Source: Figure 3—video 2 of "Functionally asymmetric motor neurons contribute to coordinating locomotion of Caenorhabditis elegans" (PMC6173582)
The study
The authors use optogenetic and chemical-genetic tools, behaviour tracking and calcium imaging to ask what the AS class of cholinergic motor neurons does in crawling. By the wiring diagram, these cells contact dorsal body wall muscle and the inhibitory VD motor neurons, which act on ventral muscle.

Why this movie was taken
It tests long-lasting silencing of AS neurons. The worms express HisCl1, a Drosophila histamine-gated chloride channel used to hyperpolarize cells. C. elegans has no histamine receptors of its own, so the channel is opened only by added histamine. Expression is targeted to AS neurons in the ventral nerve cord, but some head and tail cholinergic neurons also carry it. A freely moving worm is filmed on agar in greyscale; no fluorescent marker is shown. A label in the frame reads "no histamine" (control) first and "histamine" later (10 mM, after 4 min exposure). Playback is stated as 3x speed (75 frames/s); no clock or scale bar is seen in the frames supplied.

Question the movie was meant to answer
How do body posture and crawling compare without and with histamine?

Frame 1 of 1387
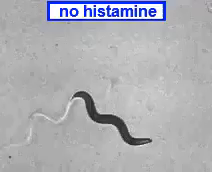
The worm crawls by bending its body dorsoventrally, and because it lies on its side on agar, those bends lie in the plane of view. Cholinergic motor neurons in the ventral nerve cord contract muscle on one side while GABAergic D neurons relax the opposite side. By the wiring diagram, AS neurons excite dorsal muscle and also the VD neurons that inhibit ventral muscle, so their activity should favour dorsal bending. HisCl1 lets the experimenters test this: histamine would open the chloride channel and hold AS neurons silent for minutes, though some head and tail cholinergic neurons carry it too.

Without histamine the channel should stay closed, so this posture is the control. The body holds a smooth wave of alternating bends, with neither side dominating, which suggests that dorsal and ventral muscle are being driven in balanced turn. A sinuous groove in the agar runs up to the tapered tail, and the paler-tipped end leading away from it is probably the head, so the worm has most likely been crawling forward, with each segment following the path of the one ahead. One frame cannot show wave speed, nor which side is dorsal.

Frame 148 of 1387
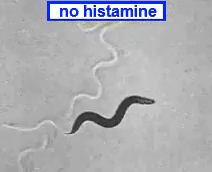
The worm crawls steadily forward without histamine, confirming that the paler-tipped end leads and is the head. The head swings to alternate sides, and the bends it starts pass back toward the tail while the body advances. The tail leaves a single sinuous groove, so posterior segments largely follow the path laid down by the head, with little sideways slip.

From other work, forward crawling relies on AVB interneurons and B-type motor neurons, with stretch from the bend ahead helping trigger the next one back. AS neurons are probably contributing to the dorsal phases here, but muscle and neuronal activity are not visible.

The worm's heading curves gradually toward one side as it crosses an older track, yet opposing bends keep alternating along the body. This looks like ordinary steering, probably from slightly unequal head bends, rather than sustained contraction of one side. No reversal or pause is seen across these roughly six seconds of real time, giving a baseline of coordinated forward propulsion.

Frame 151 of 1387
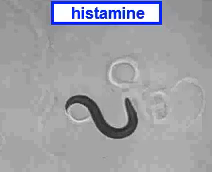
The film now cuts to a worm after 4 minutes in histamine, so this is a comparison between states and does not show the onset of silencing. Chloride flow through HisCl1 should now be holding AS neurons near or below rest. The body bends more deeply than in the control: the half with the probable head hooks into a U, while the other half curves the opposite way. Dorsal muscle can therefore probably still contract, plausibly through the remaining A- and B-type neurons.

The agar around the worm carries closed, ring-like grooves, one meeting the thin tail, instead of a travelling sinusoid. The worm has probably been looping tightly before this moment. Losing AS input should weaken dorsal excitation and also VD inhibition of ventral muscle, favouring ventral curling, but the ventral side cannot be identified here. Silenced head cholinergic neurons could also contribute by altering steering. Too few frames have passed to judge wave propagation or speed.

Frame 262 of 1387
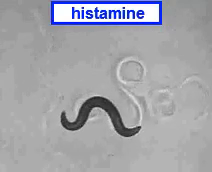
The histamine-treated worm reverses its direction of travel. It first slides toward the blunter, probable head end, whose tip reaches a ring-shaped groove, while the thin, probable tail draws out of its own ring. The worm then nearly stalls in a deep U for about two seconds before moving off tail first, and the other end leaves a sinuous groove behind it. If the ends are identified correctly, this is a switch from forward to backward crawling. From other work, that would mean drive passing from AVB and B-type neurons to AVA and A-type neurons.

Bends now alternate along the body and shift as it moves, so both muscle sides still contract and waves can still travel with AS neurons presumably silenced. The bends remain deeper than in the control, probably because reciprocal dorsal-ventral control is disturbed. The defect here is exaggerated bending with interrupted progress, not paralysis or a fixed one-sided curl, though silenced head or tail neurons could contribute.

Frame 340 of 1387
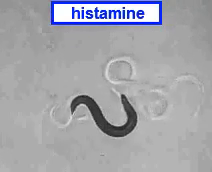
The histamine-treated worm ends its backward run, nearly stops for about two seconds and then crawls forward again. During the standstill the tail stays curled in a hook while the pale-tipped head straightens slightly, which supports the earlier identification of the ends. In the last second the head then bends back into the groove it had left while reversing, and the thin tail pulls out, leaving its own groove.

The deep bends stay nearly fixed on the agar as the body threads through them, so relative to the body they travel from head to tail. Forward propagation therefore persists with AS neurons presumably silenced, probably driven by B-type neurons with stretch coupling between segments. In other work, such a switch means activity shifts from AVA and A-type back toward AVB and B-type neurons.

The worm retraces its path, so the groove may help guide this U and repeated travel yields little net progress. Without identified dorsal and ventral sides, a ventral bias remains untested.

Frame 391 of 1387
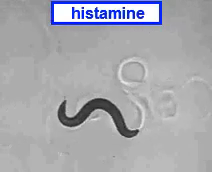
The histamine-treated worm carries its forward run on for only about a third of a second, then switches to crawling backward. The head reaches the ring while the tail draws out of its groove. The body then stops and the thin tail leads back along the track it had just left. This backward run slows for about half a second after its first moments, then speeds up again, and by the end the worm has backed up by roughly a third of its body length. Such a short forward run between two reversals could reflect unstable competition between the forward and backward circuits, but silenced head neurons or ordinary hesitation could also cause it.

As the worm backs up, the body threads through bends that stay nearly fixed on the agar, so relative to the body they now travel from tail to head, and the U behind the head unwinds as the head is drawn through it. Backward propagation thus also works with AS neurons presumably silenced. A-type motor neurons are a plausible source, because in other work they oscillate on their own and can drive backward movement (PMC5780044). The tail follows its old groove into a new hook, so the groove may be guiding it.

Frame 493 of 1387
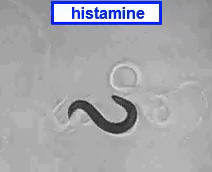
The histamine-treated worm nearly stalls, backs up a little further, then switches into a fast forward run. For about the first 1.4 seconds it barely moves. The thin tail then pushes out of its hook for roughly 1.4 seconds while the head draws back from the groove. In the last 1.4 seconds the movement flips: the tail pulls out, leaving a fresh groove, and the head drives up its old track toward the ring, faster at the end. The leading end is the blunter one with the paler tip, as expected for forward crawling.

The switch probably reflects activity passing from AVA and A-type to AVB and B-type neurons. Bends again stay nearly fixed on the agar as the body threads through them, so head-to-tail waves do not require fully active AS neurons, if silencing is effective. The front half now forms a deep U, but the retraced groove may partly impose it.

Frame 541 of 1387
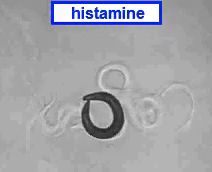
The histamine-treated worm drives forward into a closed, one-sided coil. Over about 0.6 seconds the posterior counter-bend passes off the tail, while the head starts no opposite bend to replace it. Progress then almost stops for about 0.6 seconds before the head creeps on and crosses the tail. The whip-thin tail tip, now clearly visible, supports the head assignment and forward direction.

Muscle on the inner side now dominates along nearly the whole body, so the frame 262 conclusion that there was no one-sided curl no longer holds, although this coil may be brief. If the inner side is ventral, silent AS neurons would fit: dorsal muscle loses excitation and ventral muscle loses VD inhibition. Similar coiling probably made the ring-shaped grooves.

A coil following a reversal also resembles an omega turn, which untreated worms make with a deep ventral bend. Silenced head neurons could contribute too, and the ventral side remains unidentified.

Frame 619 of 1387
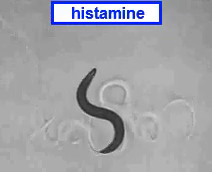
The histamine-treated worm breaks out of its coil and crawls forward, so the one-sided contraction was temporary. For about a second the coil barely moves. Over the next second the head lifts clear of the tail, straightens and begins to bend the opposite way. Then forward movement accelerates: the counter-bend deepens and occupies the front of the body while the thin tail threads out along the old curve, leaving a rounded groove. This directly supports the earlier idea that coiling made the rings.

Muscle on the coil's outer side can therefore still contract. If that side is dorsal, head motor neurons probably start the bend, and DB neurons with stretch coupling could carry it backward without AS input. The head appears to enter unmarked agar, so an old groove is unlikely to impose this bend.

The delay in starting the counter-bend would fit weakened dorsal drive, but recovery from an ordinary omega turn or silenced head neurons could also explain it. Dorsal and ventral remain unidentified.

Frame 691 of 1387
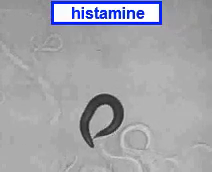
The histamine-treated worm coils again, and toward the same side of its body as before. The head swings back from the counter-bend and keeps bending that way for about 1.5 seconds. The counter-bend travels tailward and slides off the tail, so by about 2 seconds one deep bend spans almost the whole worm and the head meets the tail. Progress stalls for about half a second, then the head creeps past the tail.

This repetition suggests a consistent bias. If the favoured side is ventral, AS silencing would explain it through lost dorsal excitation and reduced VD inhibition of ventral muscle. The counter-bend shows that the opposite muscle still works, but the head again starts no timely replacement.

No reversal precedes this coil, which weakens the omega-turn explanation, and the unmarked agar makes groove guidance unlikely. Silenced head cholinergic neurons remain a plausible contributor because the coil begins at the head.

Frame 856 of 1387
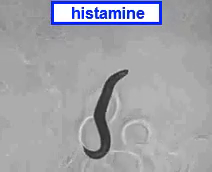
The histamine-treated worm opens one coil, curls straight into another on the same side, then escapes. For about two seconds the tail withdraws along the old loop. The head straightens briefly before turning inward again, so only a shallow counter-bend separates two deep bends. As it passes off the tail, one-sided bending takes over nearly the whole body, and progress almost stops for about a second as the head meets the tail region.

The deep-shallow contrast strengthens the case for a consistent bias: the outer-side muscle contracts, but weakly or briefly. If that side is dorsal, this fits loss of AS excitation plus weaker VD inhibition of ventral muscle. Again no reversal comes first, arguing against a typical omega turn.

The head then crosses the tail and drives forward, and within two seconds a counter-bend occupies the front half. The wave machinery still works, probably through B-type neurons. The stall may partly reflect self-contact, and silenced head neurons could contribute; ventral remains unidentified.

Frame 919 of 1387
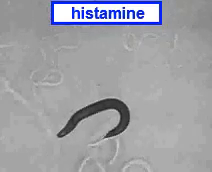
The histamine-treated worm crawls forward into another deep bend on the favoured side, but this time opens out before coiling. The head swings to that side within half a second and keeps bending through the next second. As the shallower counter-bend passes off the whip-thin tail, a single C spans the body. Forward progress slows for roughly half a second to a second, then picks up as the front half flattens, the head tip starts a slight opposite bend and the tail withdraws along its groove.

The slowing occurs without the head touching the tail, so self-contact is not needed to explain the earlier stalls. A body bent only one way probably has too little alternating curvature to push against the agar. The late start of the counter-bend fits reduced dorsal drive plus lost VD inhibition, if the inner side is ventral; its final strength cannot be judged yet. Silenced head neurons could also delay the head swing. Still, the escape shows that the bias varies from cycle to cycle, and bends keep travelling tailward, probably through B-type neurons.

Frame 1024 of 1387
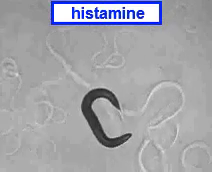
The histamine-treated worm completes one proper counter-bend, then falls back into a single deep bend on the favoured side. Within about 0.7 seconds the head swings outward, and by 1.4 seconds opposing bends alternate along the body in an almost control-like wave. The counter-bend turns the body through about 90 degrees, so in this cycle it was late more than feeble.

The head has already turned back by then and keeps to the favoured side for the remaining 2.8 seconds. The counter-bend travels tailward and leaves at the tail, so a C spans the body and forward movement slows. The midbody then flattens while the head bends further inward, possibly a failed counter-bend.

The two phases thus differ in duration: opposite-side muscle contracts well but the head's turn that way is brief. If the favoured side is ventral, lost dorsal excitation and weaker VD inhibition fit. Because the asymmetry starts at the head, silenced head cholinergic neurons remain a real alternative.

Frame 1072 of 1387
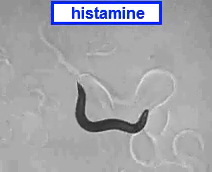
The histamine-treated worm escapes the C without coiling, but its counter-bend is cut short. Over the first 0.6 seconds the head swings outward while the body advances slowly. By about 1.3 seconds the head tip has turned back to the favoured side, and by 1.9 seconds it is sharply bent that way. Forward movement speeds up as the tail draws out along its groove, leaving only a shallow counter-bend at midbody between two deeper favoured bends.

This cycle's counter-bend is both brief and shallow, so frame 1024's "late more than feeble" does not hold for every cycle. If the favoured side is ventral, this fits reduced dorsal excitation and weaker VD inhibition of ventral muscle. The counter-bend still passes from head to midbody, probably through B-type neurons and stretch coupling.

The head turns back just as it reaches an old loop groove, which may have guided it. Silenced head cholinergic neurons could also shorten the outward swing.

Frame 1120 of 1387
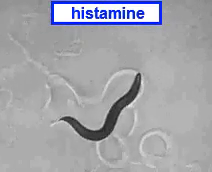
The histamine-treated worm crawls forward without coiling: for roughly two seconds, tailward waves keep moving, but the bends stay unequal. It advances slowly for the first half-second or so, then faster as the tail draws through the old favoured bend and leaves it behind. The head's favoured bend stays nearly fixed on the agar and ends up behind midbody, where it turns the body through about 110 degrees, while the shallow counter-bend reaches the tail. This again shows that waves travel with AS neurons presumably silenced, probably through B-type neurons and stretch coupling.

At the front, the head first straightens rather than bending outward. Only near the end does a slight counter-bend appear, and the head tip is already turning back to the favoured side. Dorsal drive may thus be weak from the start of the cycle, if the favoured side is ventral; silenced head cholinergic neurons could produce the same thing.

The head cuts inside the old loop before meeting its far wall, so groove guidance, suggested at frame 1072, looks less likely for most of this run.

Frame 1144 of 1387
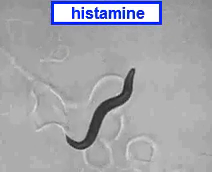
The histamine-treated worm crawls forward with a somewhat more balanced wave for about a second, slowing over the last half-second. The slight counter-bend behind the head deepens from about 25 to 45 degrees as it passes into the midbody, so opposing bends now alternate along the body. The older favoured bend, still more than twice as deep, moves toward the tail, and the old counter-bend slips off the tail tip. The counter-bend thus starts weakly, as suspected at frame 1120, but muscle on that side gains further activation as the wave passes, plausibly from B-type neurons and stretch coupling, even with AS neurons presumably silenced.

The head bends only moderately to the favoured side, then its tip turns slightly outward in the last third of a second. It crosses the old loop's wall instead of following it, which further weakens groove guidance. The bias thus eases in some cycles without disappearing, perhaps because silencing is incomplete or head motor neurons vary their drive. It is too early to say whether the new outward turn will become a full counter-bend.

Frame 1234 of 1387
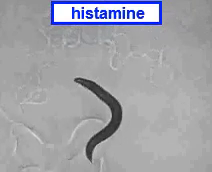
The histamine-treated worm keeps crawling forward, slowly through the middle of this stretch, but the outward head turn left open at frame 1144 does not become a full counter-bend. The head nearly straightens over the first 0.6 seconds, its tip turns to the favoured side by 1.2 seconds, and it bends sharply that way by 1.8 seconds. The bias has thus strengthened again after one more balanced cycle.

Only a shallow counter-bend forms behind the head, yet it deepens as it travels tailward and is clear near the tail at the end. Muscle on that side therefore still gains activation along the body, plausibly from B-type neurons and stretch coupling with AS neurons presumably silenced. The weakest point is again the head's initiation, which keeps silenced head cholinergic neurons as a strong alternative to lost AS drive and VD inhibition.

The new favoured bend holds its place on the agar, while the older one slips backward before the tail pulls out. For over a second the worm advances by less than a tenth of its length per second although bends keep travelling, so the unequal wave grips the agar poorly. One broad favoured bend now spans most of the body, and the head has started no replacement.

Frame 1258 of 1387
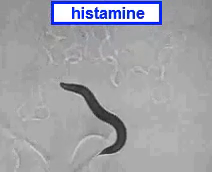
The histamine-treated worm crawls forward without coiling, and opposing bends return, though still unequal. The nearly straight stretch behind the head becomes a counter-bend within about 0.3 seconds and reaches midbody by the end, so frame 1234's single broad favoured bend was a passing phase. The head itself stays bent to the favoured side, leaving a counter-bend of under 30 degrees between a new favoured bend in front and a much deeper one behind.

Muscle on the less-favoured side is thus gaining activation behind the head, without a strong outward head swing. B-type neurons with stretch coupling could build it up with AS neurons presumably silenced. If that side is dorsal, its shallowness fits lost AS excitation, but silenced head neurons could also have weakened its start.

The old counter-bend leaves at the tail tip, and the tail then curls into the posterior favoured bend. Advance slows to roughly a tenth of a body length per second in the second half, well below the control, so the alternating posture does not yet restore brisk propulsion.

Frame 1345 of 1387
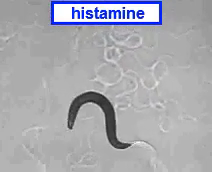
The histamine-treated worm crawls steadily forward and completes a strong counter-bend before hooking deeply to the favoured side. It speeds up after about half a second, so the slowing at frame 1258 was brief: alternating bends do support steady crawling here. The head swings outward only mildly during the first 1.7 seconds, but the counter-bend deepens at midbody and reaches the tail at control-like depth. Muscle on that side is therefore well activated behind the head, plausibly by B-type neurons and stretch coupling with AS neurons presumably silenced. The strength is gained as the bend travels, so the head's weak initiation, seen at frame 1234, persists even in this better cycle.

The bias returns in the last 1.8 seconds: the head turns back within 0.6 seconds and keeps curling until the front half forms a U, roughly twice the angle of the counter-bend. If the inner side is ventral, weaker VD inhibition could let that contraction overshoot, with reduced dorsal excitation delaying its end; silenced head neurons could do likewise. No new outward turn has begun, so coiling remains possible.

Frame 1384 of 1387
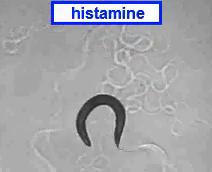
The histamine-treated worm falls back into a single one-sided bend and stalls, so frame 1345's strong counter-bend did not lead to sustained alternation. Over the first 0.8 seconds the head curls further to the favoured side, and the counter-bend slides off the whip-thin tail until a C spans the body. The worm then barely advances for the remaining 0.8 seconds, with head and tail apart, so self-contact cannot explain the stall. No outward head turn appears. The posterior straightens slightly at the end, too late to tell whether a reversal is starting.

The control kept bends balanced; this worm repeatedly loses the counter-bend, bends deeply to one side and stops progressing, though its waves can still travel. If the favoured side is ventral, silenced AS neurons would explain this through weaker dorsal excitation and less VD inhibition of ventral muscle. The ventral side is never identified here, and silenced head cholinergic neurons remain an alternative.

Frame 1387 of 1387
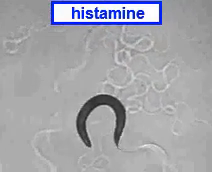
The histamine-treated worm does not visibly change over this last roughly 0.12 seconds of real time. It still holds the one-sided C, with head and tail apart and no outward head turn. The interval is too short to show more than that the stall and the favoured-side contraction last to the end of the film. Muscle on the inner side is probably still active, or the body is simply not being driven out of the bend. The film ends before the worm escapes, coils or reverses, so it leaves open whether this C would have resolved like the one at frame 1072.

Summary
C. elegans* crawls by passing alternating dorsal and ventral contractions along its body. By the wiring diagram, AS neurons excite dorsal muscle and, through VD neurons, inhibit ventral muscle. Times are real seconds from the frame number at 25 frames/s.

Without histamine (0–5.9 s), the worm crawls forward at about a third of a body length per second, with one wave cycle every 1.1 s, balanced bends and a single sinuous track. The histamine segment (about 6–55.5 s, after 4 min exposure) does not show the onset of silencing. The treated worm bends through larger angles and alternates short forward and backward runs until about 19 s. It then crawls only forward but coils to the same side at about 21, 27 and 32 s, stalling as the opposite bend leaves the tail. It escapes each time by making a late counter-bend. Later cycles vary: a near-balanced wave around 38 s, a partly balanced one around 46 s and a strong counter-bend by 52 s, before a C-shaped stall at the end. Waves therefore still travel with AS neurons presumably silenced, probably through B-type neurons and stretch coupling.

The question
Histamine turns balanced, progressive crawling into slower, one-sided bending with coils, stalls and looping tracks. The largest favoured bend rises from about 84° in the control to about 150° (median of forward frames after 24 s, tight coils left out), while the largest counter-bend falls from about 72° to about 30°. Local curvature is hardly sharper; the favoured bend is longer and lacks an opposing partner. During forward crawling, speed halves (0.34 to 0.17 body lengths/s) and the cycle lengthens to about 2.4 s. Compare frames 1 and 148 with frames 541, 691, 856 and 1384–1387. The worm is not paralysed: frames 955, 1144 and 1303 show opposing bends and forward movement.

The movie answers the behavioural comparison clearly for these recordings, but the cause only partly. The favoured side is never identified, so a ventral bias is an inference. It is a reasonable one: worms lacking VD neurons still propagate waves but bend deeper ventrally and circle to the ventral side (PMC3614513). Silenced head or tail cholinergic neurons could contribute. In this study's light-silencing movie, illuminating body segments but not the head also gives deep one-sided coiling, so head silencing is not needed for coils in general. The control lasts only 6 s, no histamine-treated worm lacking HisCl1 is shown, and silencing itself is not measured.

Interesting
1. The counter-bend often starts weakly behind the head but deepens as it travels (frames 1144, 1234, 1303). From frame 598 on, its typical depth grows several-fold from the anterior body to the tail, whereas in the control it is about even. Body motor neurons may amplify it without AS input, leaving head initiation as the weak step. I am fairly confident in the pattern, less in the cause. Restricting HisCl1 to the ventral cord, or to the head, and measuring curvature along the body would separate them.

2. The worm stalls in an open C without self-contact (frame 1384; it also slows in one before frame 919). Propulsion may fail because one bend gives too little alternating curvature to push against agar. I am fairly sure that contact is unnecessary, but reduced motor drive could also explain the stall. Varying agar stiffness while imaging muscle calcium would test this.

3. The one-sidedness may depend on how AS neurons are lost. In this study's movie of a worm two hours after AS ablation, bends are deep on both sides and loops form, without the long single-sided C seen here. Acute silencing might unbalance dorsal and ventral drive before the circuit compensates, or head neurons carrying HisCl1 might add the bias. With one worm per condition my confidence is low; tracking both conditions with a ventral landmark such as the vulva would test it.

4. The worm switches direction several times early on (frames 223–466), then crawls only forward. AS silencing might unsettle competition between AVA and AVB, but with one worm I have low confidence. Counting reversals across many worms, with histamine-only controls, and imaging AVA and AVB would test it.

